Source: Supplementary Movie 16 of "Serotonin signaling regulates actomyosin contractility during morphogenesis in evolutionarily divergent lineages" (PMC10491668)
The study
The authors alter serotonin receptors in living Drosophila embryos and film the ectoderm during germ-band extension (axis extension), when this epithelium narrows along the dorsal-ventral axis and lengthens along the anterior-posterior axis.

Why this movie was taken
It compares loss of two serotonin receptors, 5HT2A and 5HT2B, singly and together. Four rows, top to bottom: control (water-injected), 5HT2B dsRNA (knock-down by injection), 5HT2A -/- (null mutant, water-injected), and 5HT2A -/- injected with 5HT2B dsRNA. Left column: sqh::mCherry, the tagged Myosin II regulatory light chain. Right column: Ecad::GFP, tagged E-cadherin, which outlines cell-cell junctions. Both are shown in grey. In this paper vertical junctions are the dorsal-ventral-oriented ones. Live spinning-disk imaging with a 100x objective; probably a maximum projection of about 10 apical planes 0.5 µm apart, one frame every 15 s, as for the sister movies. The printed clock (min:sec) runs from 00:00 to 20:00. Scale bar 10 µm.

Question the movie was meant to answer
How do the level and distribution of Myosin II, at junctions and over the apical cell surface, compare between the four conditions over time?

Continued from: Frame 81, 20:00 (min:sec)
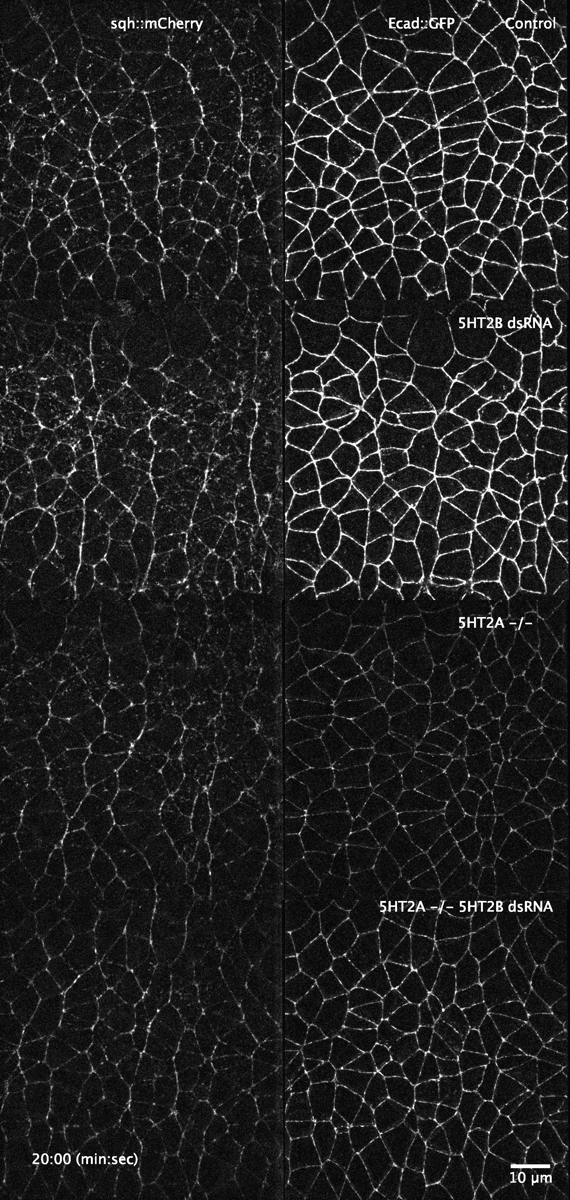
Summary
Myosin II pulls on E-cadherin junctions from two pools: a dorsal-ventral-biased junctional pool and a pulsing medial-apical pool. All four epithelia converged and extended: over 20 minutes they lengthened about 1.6 to 1.9-fold along the anterior-posterior axis. In each, at least a dozen four-cell groups lost a vertical contact and grew an anterior-posterior one, from about 04:00 in 5HT2B-depleted cells. One fan of wedge-shaped cells there did not resolve.

At 00:00, 5HT2B-depleted cells already carried strong vertical cables; one that formed by 07:15 lasted to the end. Their medial pool rose in local, unsynchronised pulses (peaks near 07:00, 09:30, 11:45, 16:15 and 18:15) while average junctional load stayed nearly level after 10:00, so medial pulses did not visibly empty into junctions. E-cadherin contacts buckled and straightened without the sheet tearing. Control vertical junctions gained motor almost continuously until about 14:45, then held, while their E-cadherin changed from punctate to continuous. 5HT2A mutant lines rose slightly until 06:30 and stayed thin, with small local medial clusters. Doubly depleted lines were fainter, with almost no medial pool. Planar polarity survived in every condition. Known GPCR signalling through Rho1 and Rok (PMC6258672) probably sets motor level, but this movie does not show it.

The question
The movie answers it for these embryos. 5HT2B depletion gives the most Myosin II in both pools. After background subtraction, control vertical junctions start at about 60% of the 5HT2B-depleted level and end above 90%, so the late difference is mainly medial: bright foci cover about 3% of the medial apex, against 1.5% in control, 0.2 to 0.3% in 5HT2A mutants and almost none after double loss. From 08:00 on, both 5HT2A-deficient tissues have weaker junctions than control; at 00:00 the 5HT2A mutant equals it, perhaps because of staging. Double loss resembles 5HT2A loss, not 5HT2B depletion, so the excess probably requires 5HT2A. The paper's other movies of 5HT2B dsRNA, the 5HT2B null and the 5HT2A null show the same directions, although in the other dsRNA movie control catches up in both pools by 20:00. Single embryos, stage differences and unverified knock-down still limit this.

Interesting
First, more Myosin II did not mean more extension. 5HT2B-depleted tissue began fastest (about 4% per minute) but slowed to 1.5% and lengthened less overall (1.6-fold) than control (1.9-fold), and apices reopened after constrictions by about a third in both. An excess medial pool might not help, or this embryo may simply be further along. Confidence is high for the extension and low for the cause; stage-matched replicates and laser ablation to measure tension would test it.

Second, E-cadherin is dimmer in both 5HT2A-deficient tissues and rises little there (flat in the mutant, about a fifth after double loss), while control rises about 70%. The paper's other 5HT2A null movie is also dimmer than its control. Medial Myosin II is known to increase E-cadherin in this tissue (PMC6258672), so weak medial contractility could explain it. Confidence is low to moderate, because reporter dosage, focus and stage could differ; equal reporter copies, antibody staining and FRAP would separate these.

Third, two broad cells with little Myosin II appear at the margin of the 5HT2B-depleted tissue; one is about 100 µm², nearly three times the typical apex, by 15:30. They fit mitotic rounding, which begins about 12 min before cytokinesis here (PMC11165716), and may buckle neighbouring contacts by compressing them (13:45 to 14:45 and 17:00 to 17:30). Confidence is moderate for rounding and low for compression; longer imaging with a histone marker would decide.

